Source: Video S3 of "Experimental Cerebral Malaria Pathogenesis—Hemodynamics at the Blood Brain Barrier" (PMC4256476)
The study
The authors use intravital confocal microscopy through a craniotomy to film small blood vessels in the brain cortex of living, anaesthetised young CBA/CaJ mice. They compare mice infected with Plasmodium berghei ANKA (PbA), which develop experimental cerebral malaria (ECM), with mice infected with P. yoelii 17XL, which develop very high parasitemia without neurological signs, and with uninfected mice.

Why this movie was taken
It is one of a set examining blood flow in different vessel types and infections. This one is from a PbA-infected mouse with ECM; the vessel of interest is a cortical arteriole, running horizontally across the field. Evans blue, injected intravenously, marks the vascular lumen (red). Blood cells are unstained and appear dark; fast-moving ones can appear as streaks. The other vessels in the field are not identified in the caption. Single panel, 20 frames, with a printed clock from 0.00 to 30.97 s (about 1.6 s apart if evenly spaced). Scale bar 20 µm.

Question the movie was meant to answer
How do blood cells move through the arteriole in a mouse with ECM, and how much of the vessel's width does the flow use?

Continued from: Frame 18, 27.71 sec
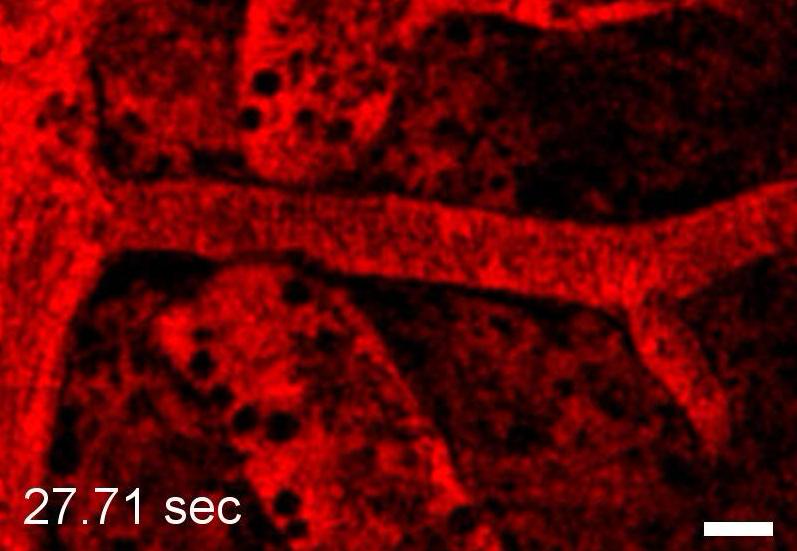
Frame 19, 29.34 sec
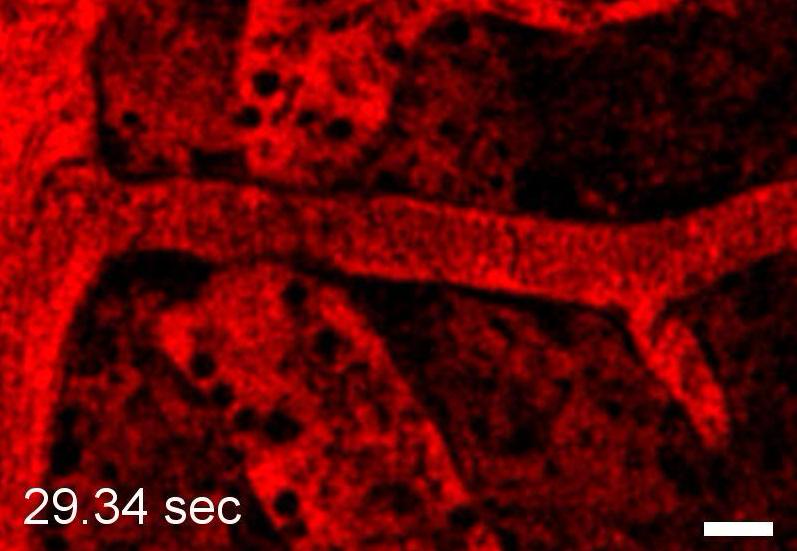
The arteriole still perfuses through its whole bore, about 20 µm wide, with new mottling and no large cell held at its wall.

At the junction, the loose cell cluster has left the upper trunk within 1.6 s, so it was not adherent. Plasma-rich blood with one or two faint small profiles replaces it, and a thin, curved dark border again arches from the corner over the cell-bearing stream. The border's return at nearly the same site suggests that vessel geometry sets where the streams meet or divide, while changing flow and cell supply probably decide when it shows.

The short branch has an oblique dark gap along one side of its neck, with plasma still continuous beside it. This resembles the transient gap at 11.41 sec and is probably a passing cell or cluster.

In the flanking vessel, most large round cells hold while smaller profiles rearrange. A few held cells look darker and others fainter, including one beside the arteriole, but every one keeps its site. Passing cells or small focal changes explain this better than arrest or detachment.

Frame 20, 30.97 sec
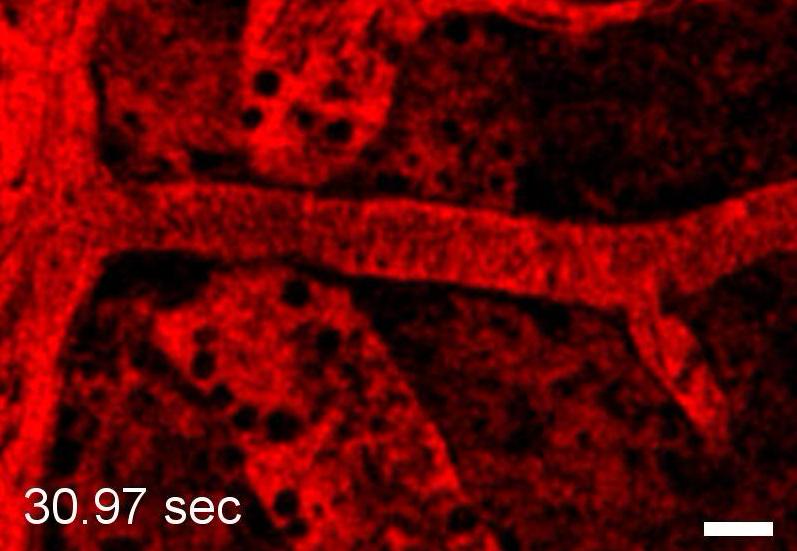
The arteriole ends the record as it began, carrying blood through its whole bore. Its lumen is still about 20 µm wide and its mottling is replaced again. Two or three small dark profiles lie near one wall midway along; they are probably red cells, though this last frame cannot test whether they stay.

At the junction, the curved border has dissolved within 1.6 s. Faint axial streaks now run down the upper trunk and blend into the mottled stream from the arteriole, while a plasma layer still lines the inner wall below. The stream separation was therefore recurrent but never fixed. In the short branch, the gap at the neck has given way to a long dark streak along one wall and a dark patch farther along, with plasma-rich blood between them. Its cells are still being exchanged, so the neck was not plugged.

In the flanking vessel, most large round cells have held for about 31 s, strong support for adhesion, probably of leukocytes. A fainter profile beside one of them looks broader now, but it has occupied that site since the first frame, so it is another held cell slightly out of focus rather than a late arrival. In this field, sustained cell retention spared the arteriole, leaving its full width available to flow.

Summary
The arteriole delivers blood toward the cortical capillary bed, and its wall sets how much passes. From 0.00 to 30.97 s its Evans blue-labelled lumen stayed about 20 µm wide near the trunk and 22–23 µm farther along, varying by less than 0.5 µm (SD). Its cell texture was replaced in every frame and no cell stayed at its wall, so red cells were probably passing too fast to resolve.

At the trunk junction, blood repeatedly separated into a plasma-rich upper stream with resolved cells and a cell-bearing stream bending between arteriole and lower trunk (1.63, 4.89, 8.15, 13.04, 17.93, 21.19, 22.82, 26.08 and 29.34 s). In between, the separation dissolved (for example 6.52, 9.78, 24.45 and 30.97 s). The short branch held passing gaps (1.63, 11.41 and 29.34 s) but was never plugged.

In the vessel flanking the arteriole, probably a venule crossing it, most large round cells (6–8 µm) held position throughout while smaller profiles moved around them. This indicates adhesion, probably of leukocytes. The surrounding tissue carried a static, mottled stain at roughly a third of the vessel signal. Tissue is almost black in the companion movie of an uninfected mouse and similarly stained in one with ECM, so dye had probably leaked through the blood-brain barrier before filming.

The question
Partly answered. Blood cells appear to move quickly through the arteriole and use its full width. Texture inside it shows no carry-over between frames (correlation about 0, against 0.6–0.97 for held cells), and its variation is similar from the centre to within about 2–3 µm of each wall. The small profiles near one wall at 3.26 s were gone by 4.89 s; those at 30.97 s come too late to test.

With 1.6 s between frames, no cell can be followed, so speed and direction are not measured. Brief rolling or capture could be missed, as could cells outside the focal plane. A steady calibre does not mean a normal one: pial arterioles in ECM have been measured 21–35% below baseline (PMC6206133), and this movie has no baseline.

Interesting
1. Among the vessels in view, sustained retention was seen in the flanking vessel, within tens of micrometres of the unobstructed arteriole. This could reflect venular adhesion molecules, lower shear or both. Persistence for 31 s makes adhesion highly likely; leukocyte and venule identities are less certain. Anti-LFA-1 reduces leukocyte arrest in these venules (PMC3486917), and ICAM-1 rises nearly tenfold in infected brain (PMC3118350). Marking leukocytes and arterial smooth muscle, then blocking ICAM-1 at measured shear, would separate the two causes.

2. Dye has left the blood, but the movie does not show from which vessel. One study places ECM leakage in postcapillary venules and not arterioles (PMC3486917); another measured albumin leakage from both (PMC3118350). I am confident of the leakage, not its source. Filming from the moment of dye injection would show where it starts.

3. The streams at the junction separated and merged repeatedly, with a boundary near the same site. In the first five frames the upper trunk alternated between streaks and resolved cells, which may be a faster pulse sampled too slowly. Image rows may also be scanned at different moments, so some contrast between upper and lower trunk could be timing. I am confident of the recurrence, but only weakly of a pulsatile cause. Fast line scans with cardiac recording and uninfected controls could test it.

4. A cell-poor plasma layer, roughly 5 µm wide, often lined the inner wall of the lower trunk. No held cells were seen there, unlike the cell-free margins behind arrested leukocytes in ECM venules, so stream splitting at the bend is the likelier cause. It could alter how many red cells a downstream branch receives. My confidence is moderate; three-dimensional imaging of labelled red cells would test it.

